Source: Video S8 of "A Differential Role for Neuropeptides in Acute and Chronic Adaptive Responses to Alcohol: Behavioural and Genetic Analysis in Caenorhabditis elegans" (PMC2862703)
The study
The authors expose adult worms to ethanol, briefly or for hours, and test how they move on a 'food race' agar plate, where worms start opposite a spot of bacteria. They compare wild-type worms with mutants, including egl-3(ok979), which lacks an enzyme needed to process most neuropeptides.

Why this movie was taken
It belongs to a test of the role of egl-3. The single worm is an egl-3(ok979) mutant given back a wild-type egl-3 gene under its native promoter (cosmid injection). It was kept 6 h on 250 mM ethanol, washed, and placed on a food race plate without ethanol. A companion movie shows the mutant without the added gene, treated similarly. Grey-scale view through a dissecting microscope, one panel; the worm is the dark moving object. No fluorescence is shown. Recorded after 5 min on the plate; played at 2x normal speed. Methods describe 30 s recordings; the frame interval of this file and the scale are not stated.

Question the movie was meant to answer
How does this worm move, bend and change direction after being removed from ethanol?

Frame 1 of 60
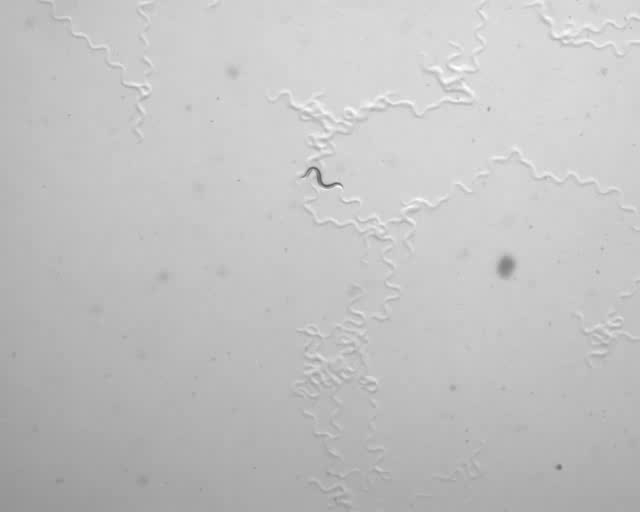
The system is one adult *C. elegans* crawling on agar. Its body-wall muscles run in dorsal and ventral bands. Cholinergic motor neurons contract one side while GABAergic neurons relax the other, and the resulting bends travel along the body and push against the groove the worm presses into the agar. Command interneurons choose forward or backward crawling, and head circuits steer. Neuropeptides tune this network, and most must be cut from precursors by EGL-3, a PC2-type proprotein convertase. This mutant carries wild-type egl-3 again, so peptide processing should be at least partly restored.

Over six hours in ethanol, a nervous system can adapt to the drug, and removing it may then expose the adaptation as withdrawal. The experiment asks whether peptide signalling shapes that response.

The worm now holds an S-shaped posture, with opposite bends along its length, so dorsal and ventral muscles are contracting alternately along the body and it is not limp or coiled. Grooves on the plate record earlier crawling: some are regular waves, others dense tangles that suggest repeated reversals and turns, though other worms may have made some of them. One frame cannot show speed or direction, and I cannot yet tell head from tail with confidence.

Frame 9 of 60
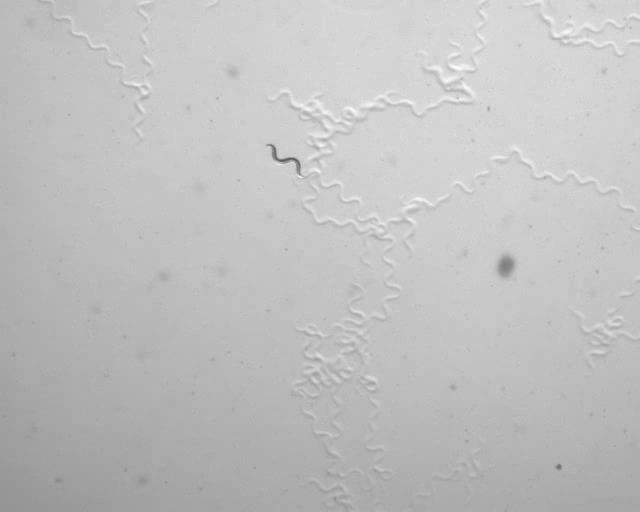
The worm is crawling forward in a sustained run, its motor circuit passing alternating dorsal and ventral bends from the leading end back along the body. It has advanced about one body length without a visible reversal or sharp turn, so its rear now lies near where its front began. The leading end swung from side to side through roughly two cycles, and the body followed. This makes it very probably the head, settling the earlier uncertainty.

The fresh groove behind the worm keeps the shape of its starting posture, so each segment followed the same path with little slip and the muscle waves were converted efficiently into thrust. Forward crawling is known to depend on AVB interneurons driving B-type motor neurons, which probably dominate here.

The worm has left the tangled tracks for unmarked agar. Such coordination fits restored peptide signalling, but one short run without the mutant comparison cannot show rescue.

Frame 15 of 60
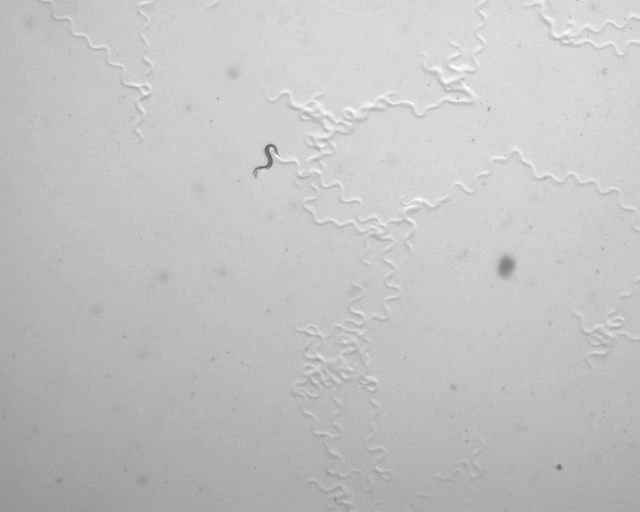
The worm has steered sharply without backing up: it made one unusually deep head bend, passed it backward along the body, and kept crawling. The head first curled round beside the anterior body, then uncurled and led off on a course roughly 100° from the earlier run. The rest of the body threaded through the same hairpin, which stayed nearly fixed on the agar and now holds the rear of the worm, while shallower bends are forming ahead of it. Propulsion thus continued through the turn, and the head assignment holds.

In other studies, SMD and RIV head motor neurons help set deep bends, and omega turns often follow reversals and are usually ventral. Here no reversal came first, and I cannot tell which side contracted. The trigger could be an odour cue, spontaneous search or lingering withdrawal. One turn cannot separate these, but it shows that this worm can recover smooth undulation straight after a deep bend.

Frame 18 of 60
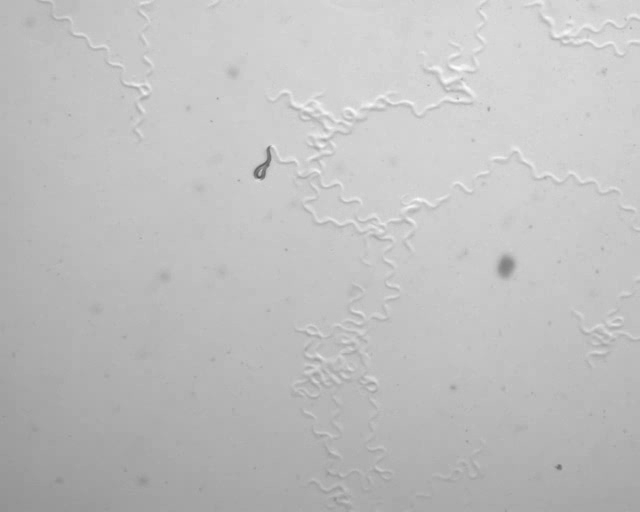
The worm has launched a second, deeper turn, curling its head back until it meets the midbody and closes a loop resembling an omega turn. The head first hooked aside, then swept back while the rear kept feeding forward through the earlier hairpin, leaving an empty groove behind the tail. No reversal is visible, so the forward wave probably kept running while head and neck muscles bent far beyond their normal crawling amplitude.

Both deep bends are toward the same body side, separated by one shallower opposite bend. That fits the ventral bias known for omega turns, perhaps through RIV and ventral SMD activity, though the ventral side is not identifiable here.

The recovery I described earlier was thus brief: only about one opposite bend before another deep one. Repeated tight turning could be residual withdrawal, incomplete rescue or ordinary local search; the worm's exit from this loop will show whether it reorients cleanly.

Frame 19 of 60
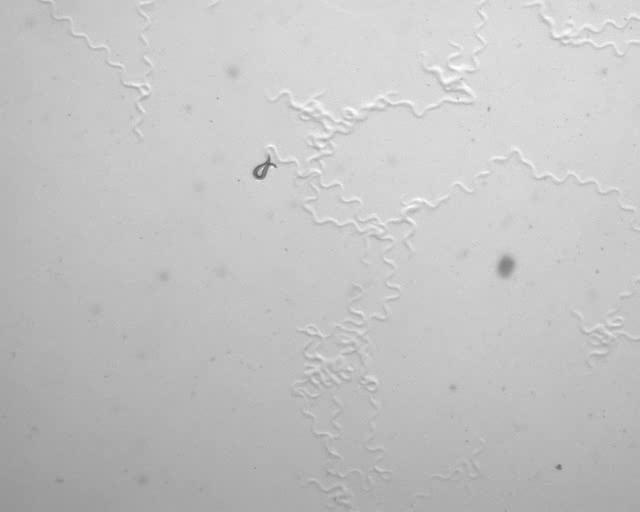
The worm is leaving its loop head first, by switching the head to a bend toward the opposite side. The head has passed its point of contact with the midbody and hooks outward, back toward the older tracks, while the deep bend stays nearly fixed on the agar and the body feeds through it. The tail has left the first hairpin, now an empty groove, so forward propulsion persisted and body contact triggered no visible withdrawal. The head probably grazed the body and turned away, though a true crossover is hard to exclude.

This answers part of the earlier question: the head is not locked to one side. The opposing head muscles have probably taken over. In other studies, SMD and RMD motor neurons help drive such alternation, and GABAergic RME neurons limit head-bend depth. The head now points roughly opposite to the original run, but the body is still looped, so a clean exit remains unproven.

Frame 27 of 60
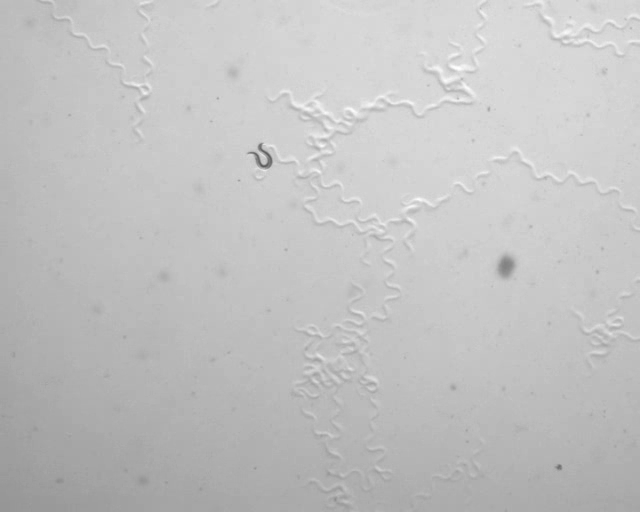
The worm has abandoned its exit from the loop, reversed for roughly half a body length, and then turned again. Its tail backed into the first hairpin while the head withdrew from the contact point along its own path, unwinding the loop. This supports a graze rather than a crossover.

This is the first visible reversal. In other studies, AVA command interneurons and A-type motor neurons drive backing. I earlier saw no withdrawal from body contact, but one followed soon afterward; touch or a spontaneous command switch could explain it.

The head then swung out of the old loop and curled deeply toward the opposite body side, leading the body into a U. It now hooks outward toward unmarked agar, near the original heading, and the tail has begun to draw forward. This resembles a reversal–omega sequence, but the change of side weakens my simple ventral-bias explanation. Both sides can bend deeply, so the worm is not locked into one-sided coiling, though frequent reorientation is costing it progress.

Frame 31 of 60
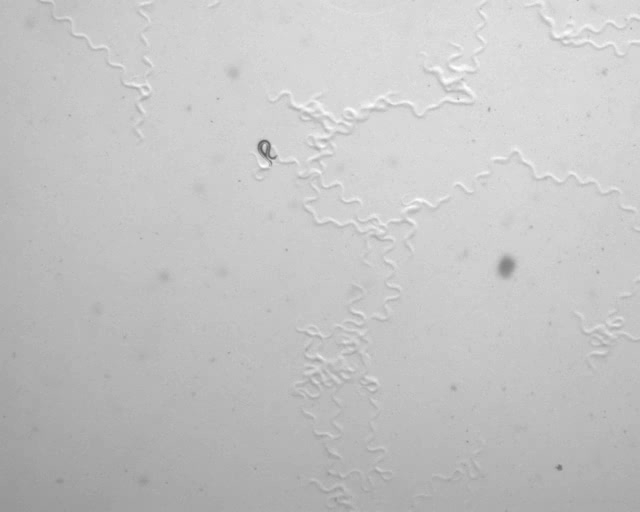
The worm has switched into reverse a second time, and its tail now leads the body into a tight loop. Soon after the U, the head stopped and withdrew along its own path, leaving the U-shaped groove empty. Meanwhile the tail curled over from the first hairpin, met the midbody and hooked outward toward the older tracks, on the side it came from, so this was probably another graze. Both ends can be followed throughout, so the direction changed; the ends were not confused. Calling this end the tail rests on the opening run having been forward.

In other work, AVA interneurons potentiate the A-type motor neurons that drive backward waves (PMC5780044), and they probably dominate now. The depth is surprising, because turning is described as absent from sustained backing (PMC10617738). The loop bends toward the same body side as the two earlier head-led turns, so a bias in drive along the body, rather than head steering alone, is one guess.

Muscle waves still move the body, but repeated deep bending and switching keep it in place. Residual withdrawal, incomplete rescue or local search could each explain this.

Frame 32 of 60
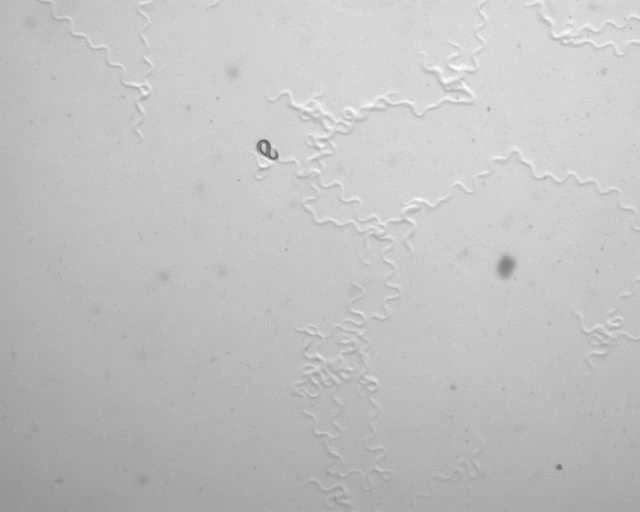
The worm keeps backing through the loop, and its tail now bends deeply toward the side opposite the loop. The tail has lengthened its outward hook into a tight U that turns back alongside the loop. Meanwhile the head has been drawn up to the contact point, leaving its groove empty. The loop itself barely shifts on the agar, so muscle waves are still passing along the body, from tail toward head, rather than the worm being frozen in a coil.

Dorsal and ventral drive therefore still alternate at the tail, but at unusually large amplitude. Head motor neurons such as SMD and RMD cannot directly explain a bend that starts at the tail. The A-type motor neurons of the posterior body, whose own oscillations can drive backward waves in other work (PMC5780044), are a likelier source.

Contact followed by an outward bend again fits a graze. Clean escape is still unproven, and residual withdrawal or incomplete rescue remains only possible.

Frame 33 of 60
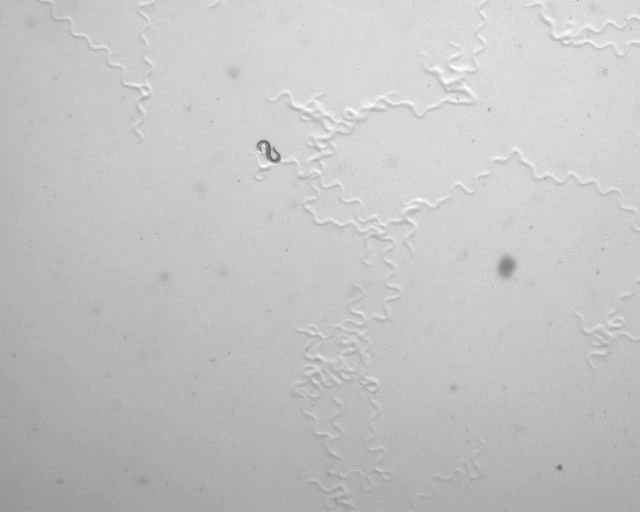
The worm has freed itself from the loop by continuing to back its body through it. The head has slipped past the contact point and followed the curve of the old loop, so the closed coil is now an open S. At the other end, the tail's counter-bend has taken in more body and grown into a broad U, with its tip pointing back alongside the midbody. The two bends are opposite and similarly deep, so dorsal and ventral muscles are still contracting alternately along the body, probably with GABAergic relaxation of the opposing side. The release is therefore travel-driven, not a collapse of muscle tone.

This settles the escape from this loop, but not a clean reorientation: the U has shifted slightly outward, and the worm has gained little ground. The leading tip looks finely tapered, which would suit a tail, but either tip of this worm looks thick or thin according to how it faces the light. The case for a reversal rests on following the ends, not on the taper.

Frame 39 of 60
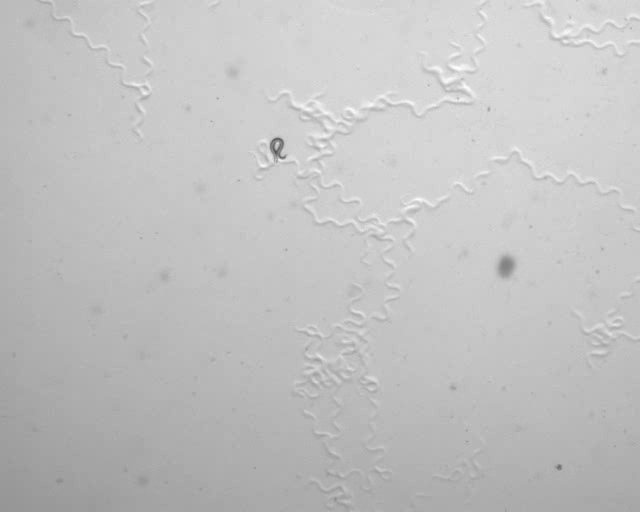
The worm is still backing, and its tail has closed another deep loop before bending outward again. The tail left the U, cut a new path, and curled toward the opposite side until it met the midbody. It now hooks away from the contact, toward the older tracks, so this looks like a graze rather than a crossover. The head followed through most of the S, leaving it as an empty groove, so waves kept producing thrust without a switch back to forward crawling.

This reversal has now carried the body through two loops, which is long. In other work the peptide FLP-18 normally shortens reversals by restraining AVA, and its loss lengthens them (PMC5965667). Incomplete return of peptide processing could therefore prolong backing, but nothing here reports any peptide.

This loop and the previous one curve toward the same body side, with one deep opposite bend between them. Dorsal and ventral drive therefore probably alternate at excessive amplitude, with some bias. The worm shifts only about a loop's width; residual withdrawal, incomplete rescue and local search remain possible causes.

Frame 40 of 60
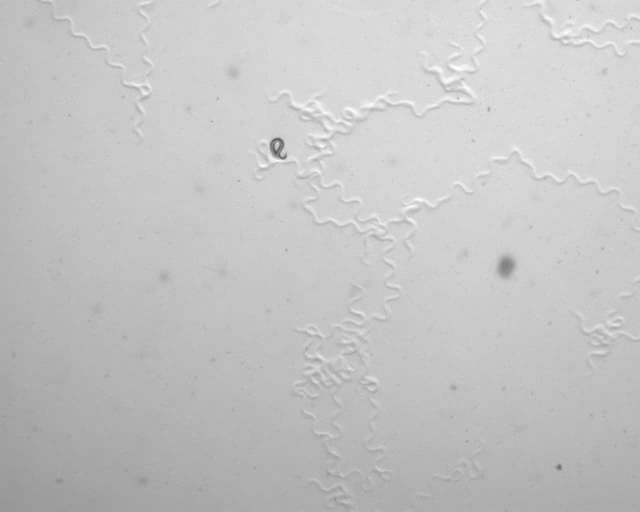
The worm is still backing through its loop, but slowly, drawing in its head while its tail deepens the outward bend slightly. The head has reached the contact point, leaving agar it occupied a frame ago empty, and the tail's hook now contains a little more body. The loop itself hardly shifts, so the contraction wave is still passing along the body rather than one set of muscles staying locked.

This repeats the earlier loop and counter-bend, so the worm seems to be alternating sides with an exaggerated amplitude while in reverse. Only about a fourteenth of the body has moved onto fresh agar, against a fifth or more in many earlier steps, so the backward wave may be losing speed. Ongoing withdrawal, incomplete rescue and local search all remain possible. The body is too tightly overlapped at the contact to rule out a crossover, so the graze reading stays tentative, and escape from this loop is not yet visible.

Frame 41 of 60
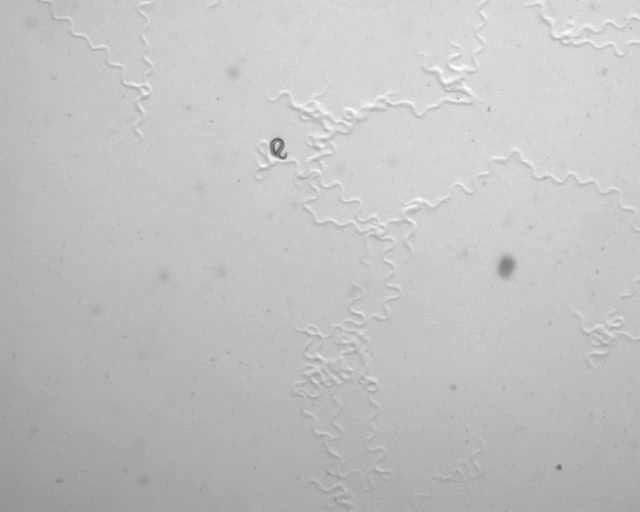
The worm has almost stopped: the wave that was backing its body through the loop shows no clear advance. The loop, the head at the contact point and the tail's outward hook are nearly where they were, and only about 4% of the body lies on newly covered agar, the smallest step so far. The slowing seen a frame ago has thus become a brief pause.

In other studies, worms often pause when forward and backward command activity (AVB versus AVA) is nearly balanced, and a pause can come before a switch of direction. Body contact or residual withdrawal could also slow the worm. The held coil does not by itself show sustained contraction, since the groove and surface tension can keep a relaxed worm bent. The next movement will show whether the worm goes on backing, as it did from the previous loop, or turns to forward crawling.

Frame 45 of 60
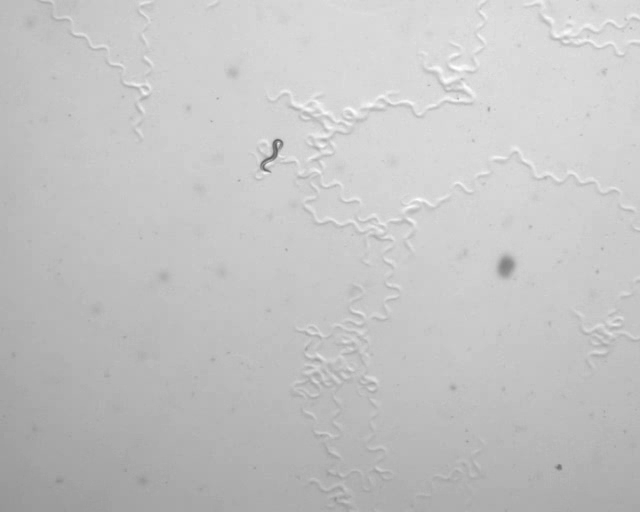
The worm has ended its reversal and crawled forward out of the loop, with the head in front again. The head emerged from the contact point and advanced past the older looping grooves toward the first hairpin's side of the track. Meanwhile the tail's outward hook was drawn back into the loop, leaving its groove empty, and the coil opened into a long S with one tight bend at the rear. The body has moved about half its length.

The leading end is the one that led the opening run and the first two turns, so this is forward crawling on that head assignment. The pause probably marked the command switch, from AVA and A-type motor neurons to AVB and B-type. Its smooth exit shows a coordinated wave in either direction, so the coil was not rigid. In other studies long reversals usually end in an omega turn that redirects the worm (PMC3614513). Here the head has made only ordinary bends so far. The cause, withdrawal or search, remains open.

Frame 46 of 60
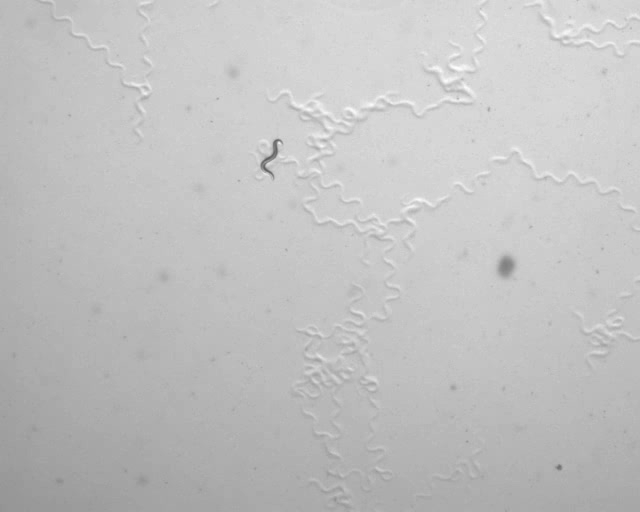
The worm is continuing its forward run out of the loop, with the head leading and the muscle wave still passing back toward the coiled rear. It has moved on by roughly a seventh of its length. The head has extended beyond the looping grooves and bent gently to the opposite side, while the trailing hook has opened as the tail drew along the curve. The middle of the body keeps almost the same path, so there is little slip, and the front half is alternating at near-ordinary amplitude.

Forward drive through AVB and B-type motor neurons therefore probably persists. The tight coiling was not a fixed motor defect, since the same muscles now make ordinary bends within a few frames of leaving the loop. No new deep turn is visible, so the long reversal has not yet been followed by an omega turn.

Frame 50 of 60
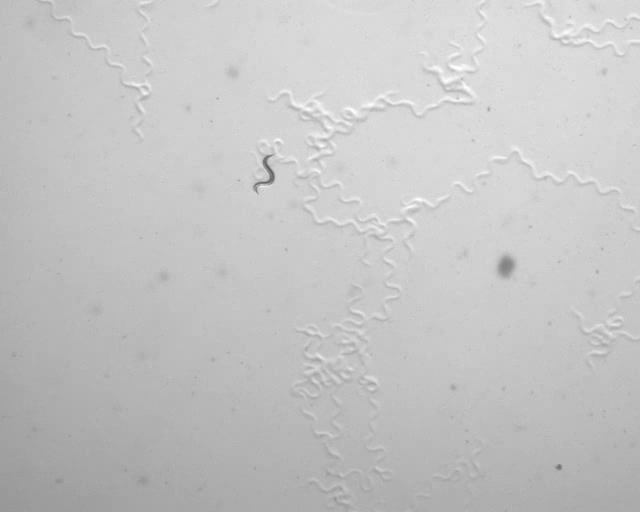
The worm is still crawling forward, now about 0.4 body length further onto less-marked agar. Its head bent to one side and has just begun curling to the other. Meanwhile the rear straightened out of its hook and followed the body's path, leaving the hook as an empty groove. Progress was steady, without a pause or loop, so dorsal and ventral muscles are alternating at near-ordinary amplitude and producing thrust efficiently.

Since leaving the coil the worm has covered about one body length, steered by side-to-side bends of the same end that led the opening run. This fits forward crawling under AVB and B-type motor neurons, which leaves the earlier pair of loops as tail-led, an unusual depth of bending for a reversal. The opposite assignment would make both smooth runs and the first deep turns backward, which is harder to accept, though no frame shows the pharynx. The worm can sustain coordinated travel between bouts of tight turning. This fits partial recovery or ordinary search equally well.

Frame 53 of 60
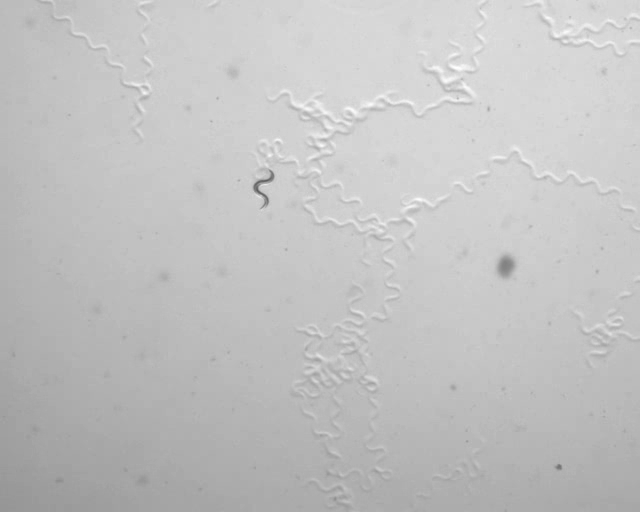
The worm is extending its forward run without a pause, reversal or new loop, so the same command state still holds and the wave keeps passing from the head backward. It has advanced about another 0.4 of its length. The head finished its curl to one side, then swung to the other, adding about one new bend on unmarked agar. The two older bends stayed almost fixed on the agar while the body slid through them, and the rear has now drawn level with the first hairpin, so slip is low.

These bends are quite deep, but they alternate evenly and the front never nears the body. Dorsal and ventral drive are therefore probably better balanced than in the looping bouts, with AVB and B-type motor neurons in control. Such sustained travel argues against a persistent coordination defect, but cannot separate recovery from a normal alternation of runs and local search.

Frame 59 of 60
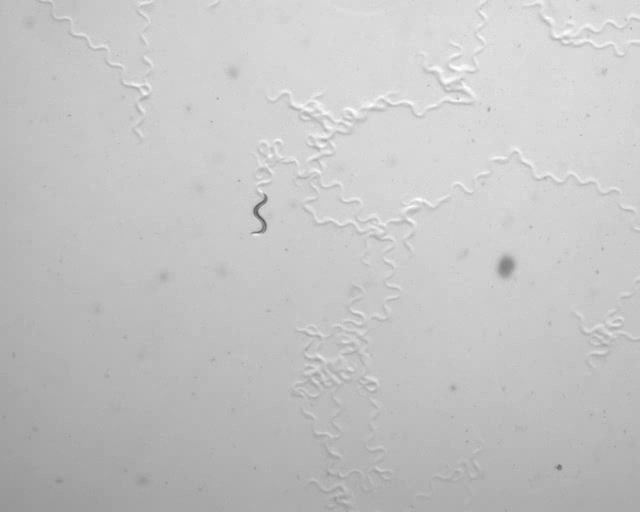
The worm is sustaining its run and its undulation is becoming more regular, so one command state has held without a pause, reversal or loop. It has advanced about two thirds of its length, and the rear has followed the front's bends, leaving them as a fresh, even groove with little slip. Bends in the body are shallower than before, while the leading end swings from side to side and now hooks outward. That hook could be an ordinary swing or the start of another deep turn.

Smaller, evenly alternating bends suggest that the extra turning drive has fallen, with dorsal and ventral excitation and GABAergic relaxation now balanced. The persistent steering strengthens the forward reading, probably AVB and B-type motor neurons, though head identity is still unproven.

Over the movie, prolonged looping gave way to efficient travel, so this worm has no fixed motor defect. Restored peptide processing, fading withdrawal or a normal switch from local search to a run could explain this; only comparison with the mutant and other worms can show rescue.

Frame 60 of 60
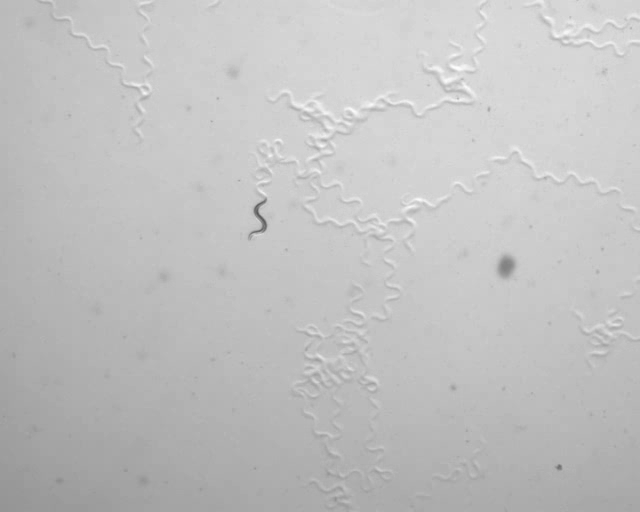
The worm is still running forward, and its head has reversed its bend, which answers the question left by the last frame: the outward hook was an ordinary steering swing, not the start of another loop. The tip has curled away from the hook's direction, back toward the line of travel, before nearing the body. The opposing head muscles have therefore probably taken over on time, as SMD and RMD head motor neurons do in other studies. The worm has advanced roughly a tenth of its length, its body sliding through nearly fixed bends and its rear vacating the last curve as a clean groove.

The movie ends with rhythmic, low-slip crawling, most likely forward. The bends are now about as wide as those of the opening run, roughly a fifth of body length from side to side, so this run may be a return to the worm's usual gait rather than a further recovery. Bouts of looping between two such similar runs fit both residual withdrawal and local search, so they cannot show how completely *egl-3* was restored.

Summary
This worm crawls by passing alternating dorsal and ventral contractions along its body. Command interneurons choose the direction, head circuits steer, and peptides made with EGL-3 are known to tune the network. Frame interval is unknown, so times are frame numbers.

From frames 1 to 9 the worm ran smoothly forward for one body length. With no reversal first, it made a hairpin turn (10–15), then closed a second, deeper loop toward the same body side (17–18) and began to leave it head first (19–20). It backed out by about half a body length (21–24), then bent forward into a U toward the opposite side (25–27). A second, longer reversal followed (29–40), in which the tail led the body through two deep loops joined by an opposite bend. The worm slowed to a near-stop at 41, then crawled forward out of the loop from 42 and ran to the end with regular, low-slip bends. Between 15 and 45 its centre shifted only about a tenth of a body length.

The ends can be followed from frame to frame, and the same end leads both smooth runs. It is taken as the head because it leads most of the movie and swings from side to side. The pharynx is not visible, and the neurons named are inferences.

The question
The movie answers this well for one worm. About 5 min after transfer, it alternates between coordinated runs (1–9, 42–60) and a bout of tight turning (10–41) with four changes of direction. Deep bends reach body contact (18–19, 31, 39) and occur on both sides, though all three contact loops bend toward one side. The worm was never held in a coil, and its final bends match those of the opening run.

The two deep head-led turns without a preceding reversal are telling. The captions of companion movies point out such unaccompanied omega turns in wild type withdrawn from ethanol and their absence in the withdrawn mutant. The withdrawn wild-type movie S3 shows a closed loop during forward travel, whereas in frames sampled across S7 the mutant kept shallow bends and closed no loop. This worm therefore behaves more like withdrawn wild type, as expected if *egl-3* was restored. One worm of each kind cannot prove rescue, and ordinary local search remains possible.

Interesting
1. The worm switches between efficient runs and tight looping within one recording. Ethanol removal may change how turns are triggered, uncoupling them from reversals, rather than the ability to undulate. The uncoupled turns are clear; their link to withdrawal is suggestive. Counting omega turns with and without a prior reversal in treated and untreated worms of each genotype would test it.

2. The two loops of the second reversal (29–40) were led by the tail on the head assignment used here. In other work turning is absent from sustained backing (PMC10617738), and losing the peptide FLP-18 lengthens reversals (PMC5965667). Long, deeply bent backing might mean that some peptide signals are not fully restored. Confidence is low. Higher magnification showing the pharynx, with AVA and AVB calcium imaging, would test it.

3. After the head touched the body (18–19) the worm backed, and after the tail touched it (39) the worm paused and went forward. These are the directions that touch to each end is known to favour, but the tail contact at 31 produced no switch. Touch might trigger these responses, or chance might. Confidence is low. Comparing contact and near-miss loops, then repeating this in touch-defective *mec-4* worms and after disrupting nose-touch neurons, would test it.

